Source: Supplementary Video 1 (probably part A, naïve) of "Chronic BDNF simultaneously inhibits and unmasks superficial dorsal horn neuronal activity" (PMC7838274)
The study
The authors keep transverse spinal cord slices from embryonic (E13-14) rats in long-term serum-free organotypic culture, treat some for 5-6 days with the growth factor BDNF, a model related to neuropathic pain, and compare intracellular calcium in dorsal horn neurons with that in age-matched untreated slices.

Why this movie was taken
It is a representative recording of the untreated condition. The slice was loaded for 1 h with Fluo-4-AM (green, brighter when calcium rises) and superfused with external solution at about 20 °C; no drug is named for this movie. Single panel, one fixed confocal plane, 512 x 512 pixels, 20x objective, 100 frames. The stated scan time is 0.8-1.08 s per frame; no clock is printed. Scale bar 20 µm. In the analysis, neuronal cell bodies were picked by shape and size.

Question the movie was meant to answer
Does calcium in individual cells change over time in an untreated slice, and how do the cells compare with one another?

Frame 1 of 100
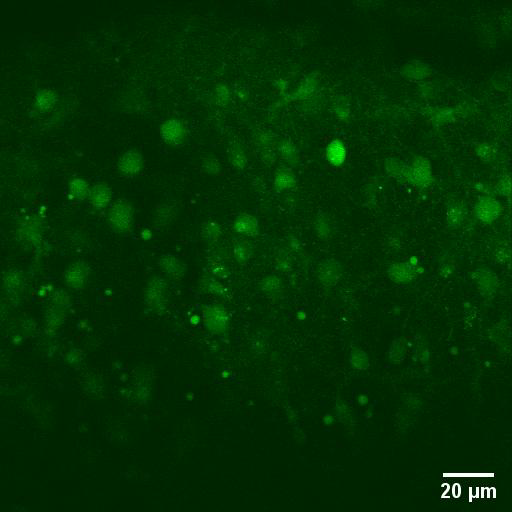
The spinal superficial dorsal horn is the first relay for pain and temperature signals, where small excitatory and inhibitory interneurons, mixed with glia, shape what sensory fibres deliver. In such neurons, firing opens voltage-gated calcium channels and synaptic glutamate can admit more calcium through NMDA receptors. Pumps and exchangers then clear it over seconds, probably more slowly at 20 °C. Fluo-4 reports this in the cell body, so the recording can ask whether an untreated network generates calcium changes on its own, and whether cells change together or separately.

At the start, dozens of round to oval somata, mostly about 7-10 µm across, hold dye at low to moderate levels. One scan cannot tell whether they are at rest or still carry calcium from recent firing. One oval cell far outshines its neighbours. It could be caught in a calcium rise, hold chronically high calcium because it is damaged, or simply have taken up more dye; only its time course can help separate these. The same caution applies to the dimmer cells, since Fluo-4 is not ratiometric and some lie partly out of the focal plane. A few irregular cells with short processes may be glia or neurons with dendrites in the plane. The compact bodies of about 3 µm are too small for somata and are probably cell fragments or trapped dye.

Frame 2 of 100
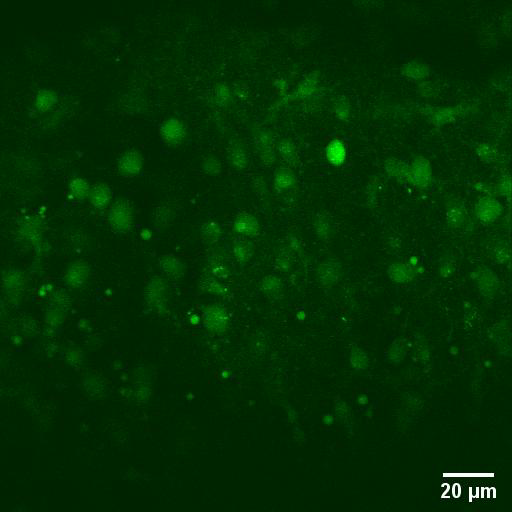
The network is not at rest: many somata and the neuropil lose Fluo-4 signal over this single scan, about 1 s, as cells do while clearing calcium after a burst of firing. A dim soma beside a bright compact fragment, the larger cell of a fused pair, a large round soma and a round soma beside the upper central cells each fall by roughly 10-20% of their resting signal, and the neuropil haze between them drops most steeply. The recording therefore probably begins within or just after a burst shared by many cells, with pumps and exchangers now removing calcium that entered through voltage-gated channels and, in dendrites, synaptic receptors.

A brighter first scan for optical reasons could look similar, but most of the compact fragments and several other somata barely change, so a selective fall in calcium fits better. With two scans this cannot yet be certain.

The outstanding oval cell does not fall with the others. That rules out only a very brief calcium spike in it; a transient decaying over several seconds, sustained high calcium and heavy dye loading all remain possible.

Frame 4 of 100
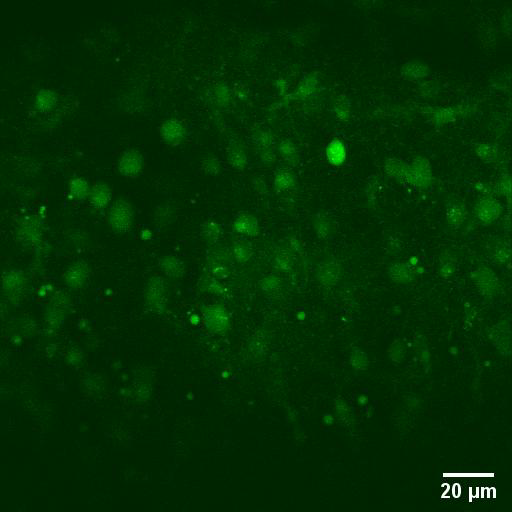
Dendrites, axons and a set of somata load with calcium together: a network burst strikes partway through this last scan. The neuropil among the lower central cells gains roughly 40-50% of its resting Fluo-4 signal, and about a dozen somata join, including the large central soma (about 18%), a small soma within the bright haze (about 30%) and a dim cell farther out (about 50%). Because the tissue is read line by line, only the part scanned after the burst shows it. The boundary crosses the whole slice at nearly the same line, so cells and neuropil some 150 µm apart are recruited within about 30 ms. That speed fits action potentials and fast synapses opening calcium channels; a glial wave would take seconds, and a focus shift would not leave the compact fragments unchanged.

The part scanned before the burst is still emptying from its earlier activity: the large round soma and the fused pair continue to fall. The dim soma beside the bright fragment was scanned after the burst yet keeps fading, so recruitment is selective.

The outstanding oval cell stays bright for about 3 s, which makes a quickly decaying transient less likely. It is not saturated, so a fall would show.

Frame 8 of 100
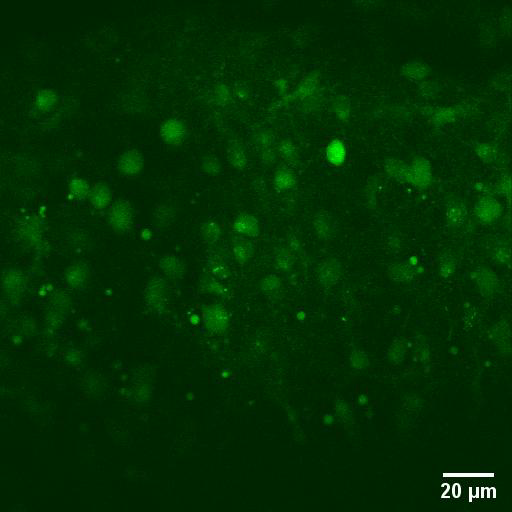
The burst at frame 4 turns out to have reached the rest of the network too. In the next scan the somata that had been read just before it now carry its calcium: a round soma between the row of three and the upper central cells, the large round soma at the far side, an upper central soma and one cell of the fused pair each gain about 17-25%. Meanwhile the neuropil haze loses most of its gain within that one scan. Thin processes have much membrane for their volume and empty fast, whereas somata take several seconds.

A second burst then arrives by frame 8, about 3-4 s after the first. About 14 somata rise again, the round soma by a third and the larger fused cell by a quarter, while its fused partner hardly changes. Two neighbours sharing the same focus but not the same response argue strongly for calcium in chosen cells. Recurrent excitation spreading through a connected subset would produce this.

The dim soma beside the bright fragment is recruited by neither burst and drops to a steady low level. The outstanding oval cell stays bright for about 6-8 s with no decline, which favours sustained high calcium or heavy dye loading.

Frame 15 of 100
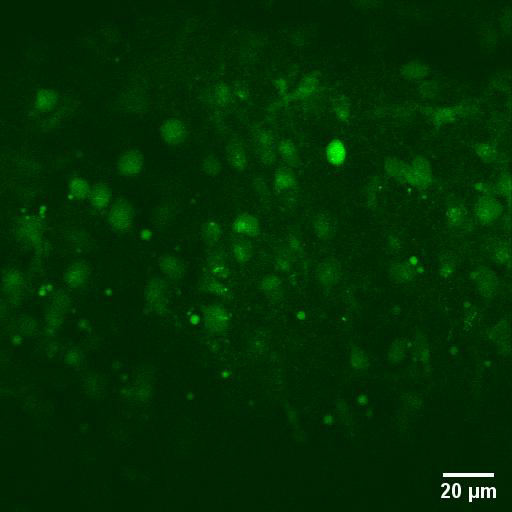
The network fires another shared burst in the middle of this interval. For three scans after frame 8 the recruited somata lose calcium along smooth, slowing curves, as pumps and exchangers would produce; then at frame 12 about 16 somata jump within one scan. The upper central soma gains about 22%, the round soma and the large round soma about 17%, and one of the row of three about 10%, with neuropil haze rising between them. Its onset is again a sharp front across the line-by-line scan, so these separated cells are driven almost simultaneously. Afterwards they empty again, and the field is nearly back to its lowest level by frame 15.

The cycle so far is fast loading and slow recovery every 3-5 s. Interneurons that excite one another, followed by a refractory pause, would explain it; the movie does not show which synapses are used. In acute mouse slices, superficial dorsal horn neurons also group their spikes into brief bursts at irregular intervals (PMC11271371).

The outstanding oval cell does not decay; if anything it gains a few per cent. Clearance after a single brief burst should have shown by now, so sustained high calcium or heavy dye loading is more likely.

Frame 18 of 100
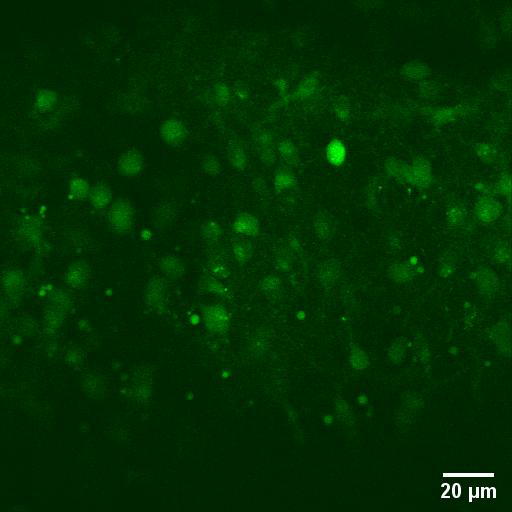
After the longest pause so far, about 5 s, the network ignites more broadly than before. The burst begins late in the scan before last, in the tissue read at its end, and continues through this one, bringing in about 22 of the roughly 70 somata that can be followed. The large central soma gains about 31%, the dim soma beside the bright fragment about 37%, a pear-shaped cell about 44%, and one of the row of three about 23%. The pear-shaped cell's tapering process fills as well, as expected if firing opens calcium channels in both soma and dendrite. The neuropil haze strengthens around them.

The spread from one side of the field to the other within about 30 ms in earlier bursts, together with the selectivity here, points to common synaptic drive. Many somata, including several beside recruited ones, stay flat; they may be inhibited, weakly connected, or glial.

The dim soma was passed over by the earlier bursts but joins now, so membership varies from burst to burst. Even the outstanding oval cell rises by about 6%, so it still appears able to change and is not simply inert.

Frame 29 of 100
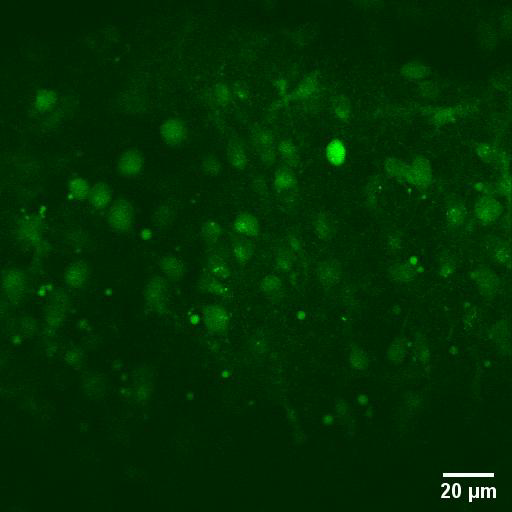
The ignition grows into sustained activity in a subset of cells. One soma at the edge of the group gives the largest response, gaining about three quarters of its resting signal at the next scan, staying high for roughly 5 s and recovering by the end. It is not alone: an oval cell about 140 µm away jumps by about half in the same scan, and a long thin process near that cell lights up with it; a small upper central soma and a dim soma on the same side as the edge cell follow the same course. Separated cells rising within a second and staying up suggest a barrage of spikes under shared drive; store release may prolong it but would not easily align them.

Shorter bursts recur on top, near frames 22, 24 and 26. The one at frame 26 fills the lower central neuropil by nearly 50%, and the somata read before it show their rise one scan later. The first of the row of three also gains about 15% early on before recovering.

A structure at the very edge of the field gains about 80% at frames 26-27 and holds it. That looks more like a calcium plateau, perhaps in a glial cell, or a process moving into the plane. The outstanding oval cell settles about 10% above its starting level.

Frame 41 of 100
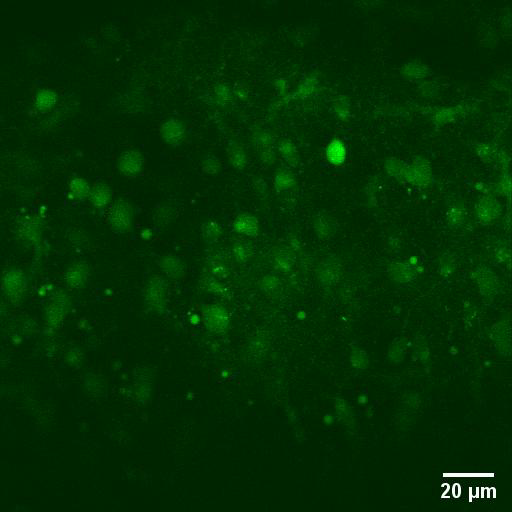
The same subset enters a second sustained phase. The edge cell jumps by about 90% of its resting signal, 13 scans after its first onset, stays high for about 6-7 s with a small new gain near the end, then falls back towards baseline. The oval cell 140 µm away (about 31%) and the dim soma on the edge cell's side (about 47%) rise in the same scan, as they did the first time. Two joint onsets make independent pacemakers in each cell unlikely; a shared input, or direct connections among them, fits better. The small upper central soma breaks away from this group and joins several scans later.

The round soma and the larger fused cell do the opposite: through most of this phase they sit at their lowest levels and give no bursts. Perhaps inhibition, or fatigue after repeated firing, keeps them out; calcium alone cannot show which.

A strong burst closes the interval. In the last scan the lower central neuropil gains about 50% and a soma within it about 44%, again with a sharp simultaneous front across the slice, so this is network activity and not a change of focus. The outstanding oval cell holds its slightly raised level until near the end, then slips by about 5%.

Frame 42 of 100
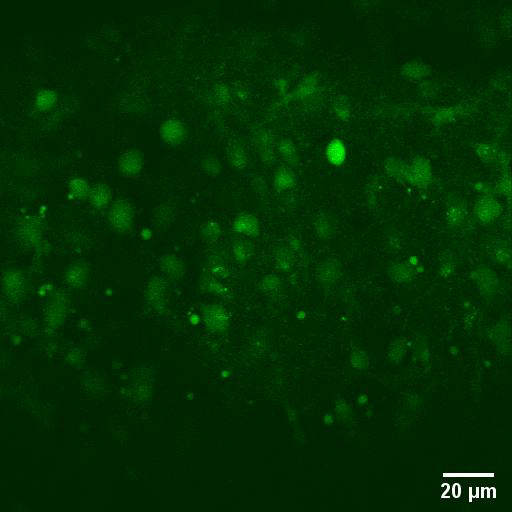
This one scan shows how differently two compartments handle the same burst. The neuropil among the lower central cells loses most of its calcium gain within about 1 s, because thin processes have little volume and a large clearing surface. The soma inside that haze loses about half of its gain over the same time, and somata recovering from earlier bursts took several seconds.

The cells that had been read just before the burst now reveal that they took part. The round soma between the row of three and the upper central cells gains about 37%, one cell of the fused pair 30%, the large round soma 24%, one of the row of three 20% and an upper central soma 19%. Together with those seen one scan earlier, about 20 somata across the field joined. Opposite changes in the two halves are therefore one event sampled at two moments by the scan, not noise. The round soma and fused cell, silent through the previous phase, are back in the active group.

The edge cell stays near its recovered level and takes little part, although it produced the largest responses earlier. Recruitment is thus not fixed by how strongly a cell can respond.

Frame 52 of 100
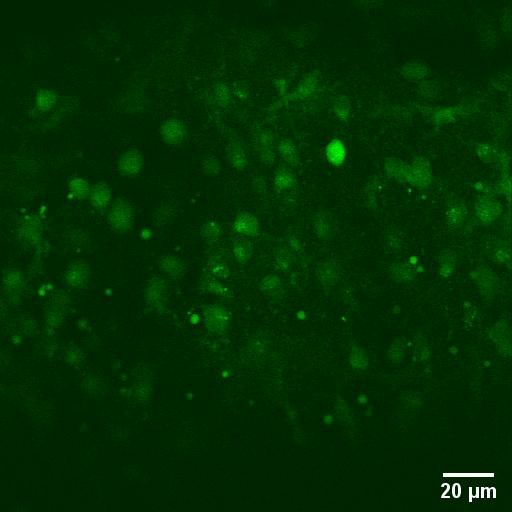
With the edge cell quiet, the network returns to brief shared bursts. They strike near frames 45, 48 and late in 52, about 3-4 s apart. The first recruits about 18 somata and neuropil throughout the area read after its onset; the round soma gains about 32%, one fused cell 28%, and a dim cell at the far margin about half. Each rise fills within a scan and empties over the next few, and each onset crosses the field as a sharp line, so the drive arrives nearly simultaneously. The late burst shows so far only in the tissue read at the end of the last scan.

The edge cell does not join with another large response. Its two large rises were 13 scans apart and more than 13 scans have now passed since the second, so it has no strict rhythm of its own. Its partners in those phases are also near baseline.

A small speckled cell about 20 µm from the dim soma behaves differently: near frames 50-51 it climbs by about 20% and stays up without a burst-like fall. Slow store release, as in many glial cells, would fit, though its identity is unknown. The outstanding oval cell drifts a few per cent lower, still far brighter than its neighbours.

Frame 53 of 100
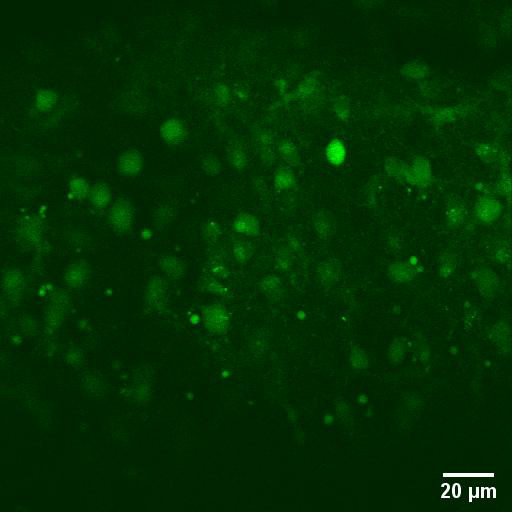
The burst that began late in the previous scan now shows in the somata that had been read before it: about 16 rise in this one scan, about 1 s. The dim soma beside the bright fragment gains about 67%, the large round soma at the far side 42%, the round soma near the upper central cells 37%, one fused cell 29%, the oval cell that had accompanied the edge cell 25% and the large central soma 24%. The lower neuropil, filled one scan ago, is already emptying. A single synchronous drive sampled at two moments explains both directions of change.

These cells are spread over more than 100 µm, and those lying between them, such as the other fused cell and several neuropil-embedded somata, do not follow. That excludes a wave creeping from cell to cell and favours shared synaptic input that makes a selected set fire and opens their voltage-gated channels.

The dim soma was silent for most of the recent bursts but answers this one strongly. Its threshold may be high, so that only some combinations of input make it fire. The edge cell gains only about 5%, and the outstanding oval cell about 3%.

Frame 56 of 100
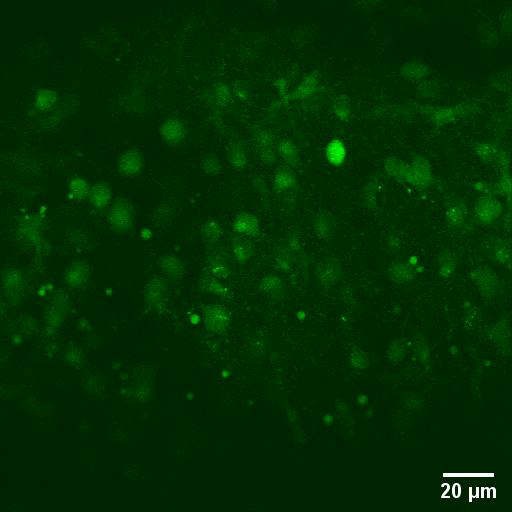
The recruited somata clear the calcium of the last burst. Over about 3 s the large round soma, the round soma near the upper central cells and the larger fused cell fall along smooth curves, losing about half their gain in one to two scans and most of it in three. The dim soma beside the bright fragment empties more slowly and still holds about a third of its gain at the end. Pumps, exchangers and uptake into stores would produce such curves; the slower one may reflect a larger load, stronger buffering or slower pumping. Fluo-4 itself binds calcium and lengthens all of them somewhat.

The cells that did not join, including the other fused cell, change little, so the dimming belongs to the cells that fired and not to the whole field. The speckled cell keeps its slow plateau, still without the rapid fall of the bursting neurons.

The edge cell stays quiet and the outstanding oval cell shows no decay. The network as a whole is in a recovery phase, in which depleted transmitter or lingering inhibition could delay the next burst.

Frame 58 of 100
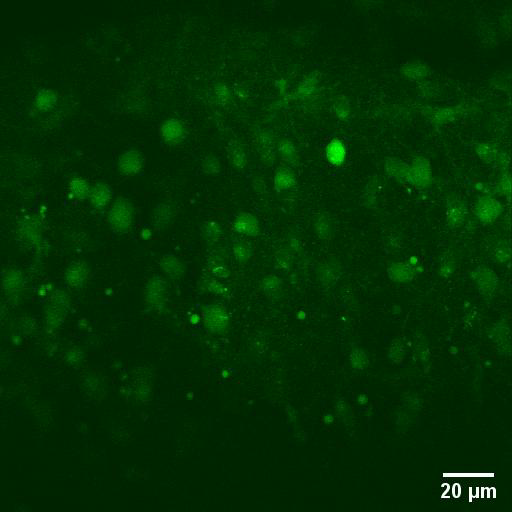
After one more quiet scan the network fires one of its widest bursts: about 24 of the roughly 70 somata gain calcium within about 1 s, some 5 scans after the previous one. The dim soma beside the bright fragment again rises by about 67%, the round soma near the upper central cells by 38%, the large round soma by 22%, one fused cell by 20%, and the upper central soma by 21%; two of the row of three and the oval cell that accompanied the edge cell join as well. Upper neuropil brightens along with them. Nearly the same set answered the previous burst, as expected if a stable circuit of connected interneurons is repeatedly driven to threshold.

A focus shift would move the compact fragments and the non-joining cells too, and these hold. Each rise is followed by slow clearance in the earlier bursts, the signature of calcium and not of sharpness.

The outstanding oval cell also gains about 7%. It therefore probably receives some of the same drive, though heavy loading or a raised resting level makes the fraction small. The edge cell gains only about 5% and produces no third large response.

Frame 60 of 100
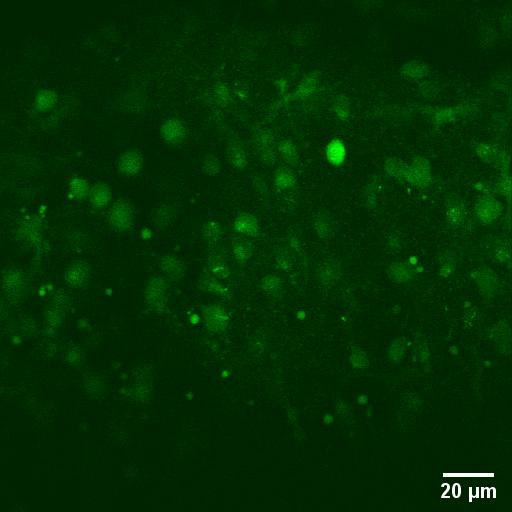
The cells recruited two scans ago are clearing their calcium, and their neighbours with them. Over about 2 s the dim soma beside the bright fragment gives up nearly half of its gain, while the large round soma, the round soma near the upper central cells and one fused cell lose half or more. The large central soma and the surrounding haze empty too. A common fall is what a network-wide burst predicts: cells that were loaded together recover together, each at its own rate.

The somata that did not join remain level, so this is not a general loss of signal. It strengthens the view that the two rises of the large round soma and the dim soma were genuine and had the same cause in many other cells, most simply recurrent synaptic excitation. The trigger is not visible; a few spontaneously active interneurons could start it.

The edge cell makes no third large rise. The outstanding oval cell stays at the level it gained, several per cent above its value before the burst. No new burst begins in these two scans.

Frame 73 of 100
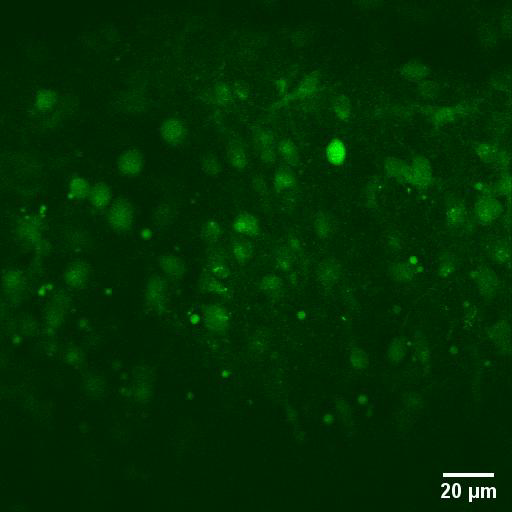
The network keeps firing in brief shared bursts, while its strongest recent member drops out. Bursts arrive at frames 62-63 and 67-68, recruiting about 18 and 16 somata, with a smaller local one near frame 70. In each, the neuropil and somata read after the onset rise first, and the rest follow in the next scan: the large round soma and the larger fused cell gain about 20-30%, and the round soma about 36% at frame 68. Between bursts they empty within a few seconds. At frame 70 the response is concentrated in a dim cell at the far margin, so drive can also stay local.

The dim soma beside the bright fragment finishes clearing the calcium of frame 58 within the first 3-4 scans and then stays flat through all these bursts. Its fall is recovery from a burst shared with many cells, not a transient of its own, and its absence now shows that recruitment is partial. Short-term synaptic depression or inhibition might keep it below threshold.

The edge cell makes no third large rise. The outstanding oval cell fluctuates by a few per cent without a lasting decay after about 58-78 s, consistent with heavy loading or sustained high calcium.

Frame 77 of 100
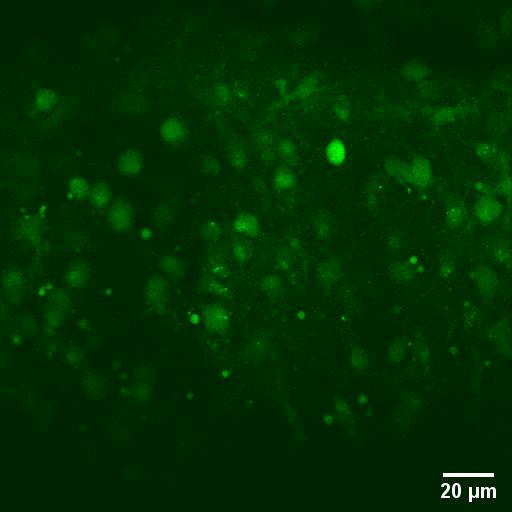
Two bursts come in quick succession, about 2 s apart, after some 4 s of quiet. The first begins partway through frame 75: the lower neuropil gains roughly 30-37% and about ten somata join, some of them, such as the round soma near the upper central cells (35%), read one scan later. Before they have emptied, a second burst at frame 77 lifts the large central soma, the large round soma, one fused cell and the upper central soma by about 13-16%. The second rise sits on the remaining calcium of the first, so these somata end higher than after either burst alone.

Such close pairing shows that the circuit does not need its usual pause of several seconds before firing again. Incomplete recruitment in the first burst could leave enough excitable cells for a second.

The neighbour of the round soma and the row of three hardly change, and the dim soma beside the bright fragment joins neither burst. The edge cell moves by only a few per cent, and the outstanding oval cell stays bright and essentially level. Activity at the somata is therefore shared but confined to a subset.

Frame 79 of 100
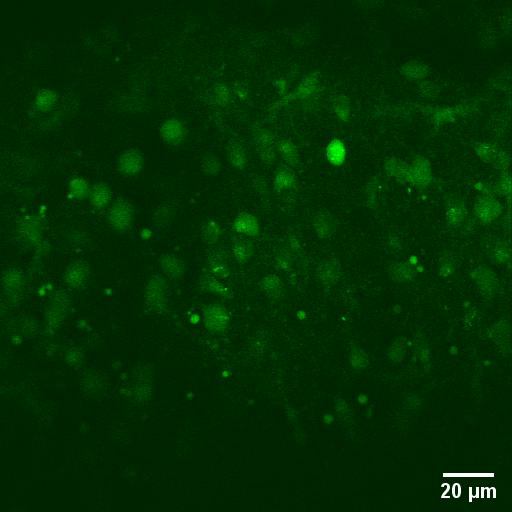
The network recovers from its paired bursts. Over these roughly 2 s no new burst begins; the larger fused cell, the large round soma, the upper central soma, the large central soma and the upper neuropil all lose calcium together, with the two somata that had risen most falling fastest. Pumps and exchangers would act in every loaded cell at once, so a coordinated fall is the expected sequel to a coordinated rise. Cells that took no part, such as the other fused cell, stay level.

The round soma between the row of three and the upper central cells also falls, from a rise that had begun two scans before frame 77. Its rise and fall now form a complete small transient like those it gave in earlier bursts.

The edge cell starts no third large rise, and the outstanding oval cell shows no lasting decay. With the recruited cells still slightly loaded, the next burst will show whether the network has recovered its excitability.

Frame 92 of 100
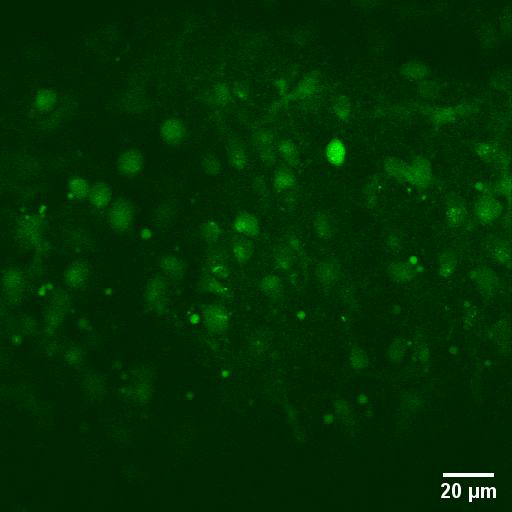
The network fires a burst at frame 82, falls quiet for about 6 s, its longest pause, and then fires a broader one at frames 88-89. The first recruits about 13 somata, and the round soma near the upper central cells gains 40% when it is read in the following scan. During the pause the field drops to its lowest level of the recording, the best view of true rest. The second burst starts late in frame 88 and brings in about 15 somata: the dim soma beside the bright fragment gains about 76%, its largest jump, the larger fused cell 37%, the round soma 35%, the oval cell that once accompanied the edge cell 33%, the large central soma 28% and the large round soma 25%.

The dim soma and the large round soma thus rise together again, as at frames 53 and 58, and both decay smoothly by the last scan. Recurring joint onsets among the same widely spaced cells support shared synaptic drive. The dim soma answers only some bursts, usually wide ones, as a cell with a high threshold would.

The edge cell makes no third large rise, and the outstanding oval cell shows only small fluctuations. The speckled cell climbs slowly again, with no sharp onset.

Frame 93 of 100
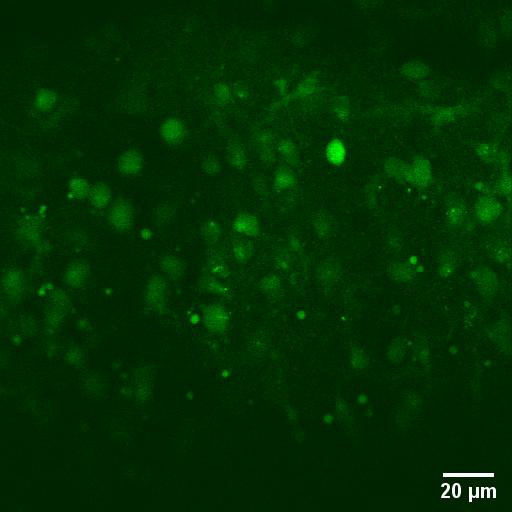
The network fires another of its widest bursts within this single scan of about 1 s. About 20 somata gain calcium: the round soma near the upper central cells by about 35%, one fused cell 26%, the large round soma 21%, the small upper central soma 20%, a dim soma beside the lower central cells about 24%, and the large central soma and the oval cell that accompanied the edge cell 15% each. Upper neuropil brightens between them. The burst comes about 4 s after the last one, when its members had nearly emptied, and its first trace was at the very end of the previous scan.

The dim soma beside the bright fragment does not join. It continues its smooth decline from the burst at frame 89, which confirms that rise as a calcium transient. Cells that are rising and one that is falling, side by side in the same focal plane, argue against a focus shift.

The edge cell gains about 8% and starts no third large response; the outstanding oval cell gains about 5%. Most somata outside the recruited set stay near resting balance, so the circuit remains selective even in a wide burst.

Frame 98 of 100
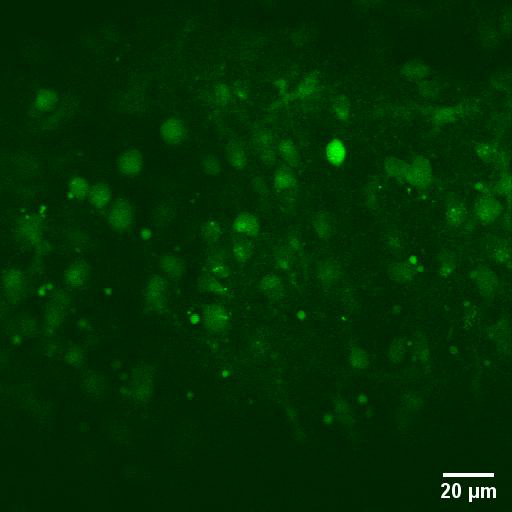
The burst of frame 93 deepens and then clears. One scan later the round soma near the upper central cells gains a further quarter of its resting signal, reaching its highest level of the recording, and the large round soma, the upper central soma and the large central soma rise by another 11% or so. A second volley about 1 s after the first, before calcium was cleared, would add in this way; slow completion of one burst is also possible. Over the next 3-4 s these somata fall along smooth curves close to baseline, while cells that did not join stay level.

A new burst is just starting at the end of the last scan: the pear-shaped cell gains about 23% and a dim cell near it about 30%, both in the strip read after the onset, and the rest of the slice has yet to be read.

The dim soma beside the bright fragment has settled back to its resting level, completing the decay that followed frame 89. The edge cell starts no third large rise. The outstanding oval cell is several per cent above its level before the burst and does not decline.

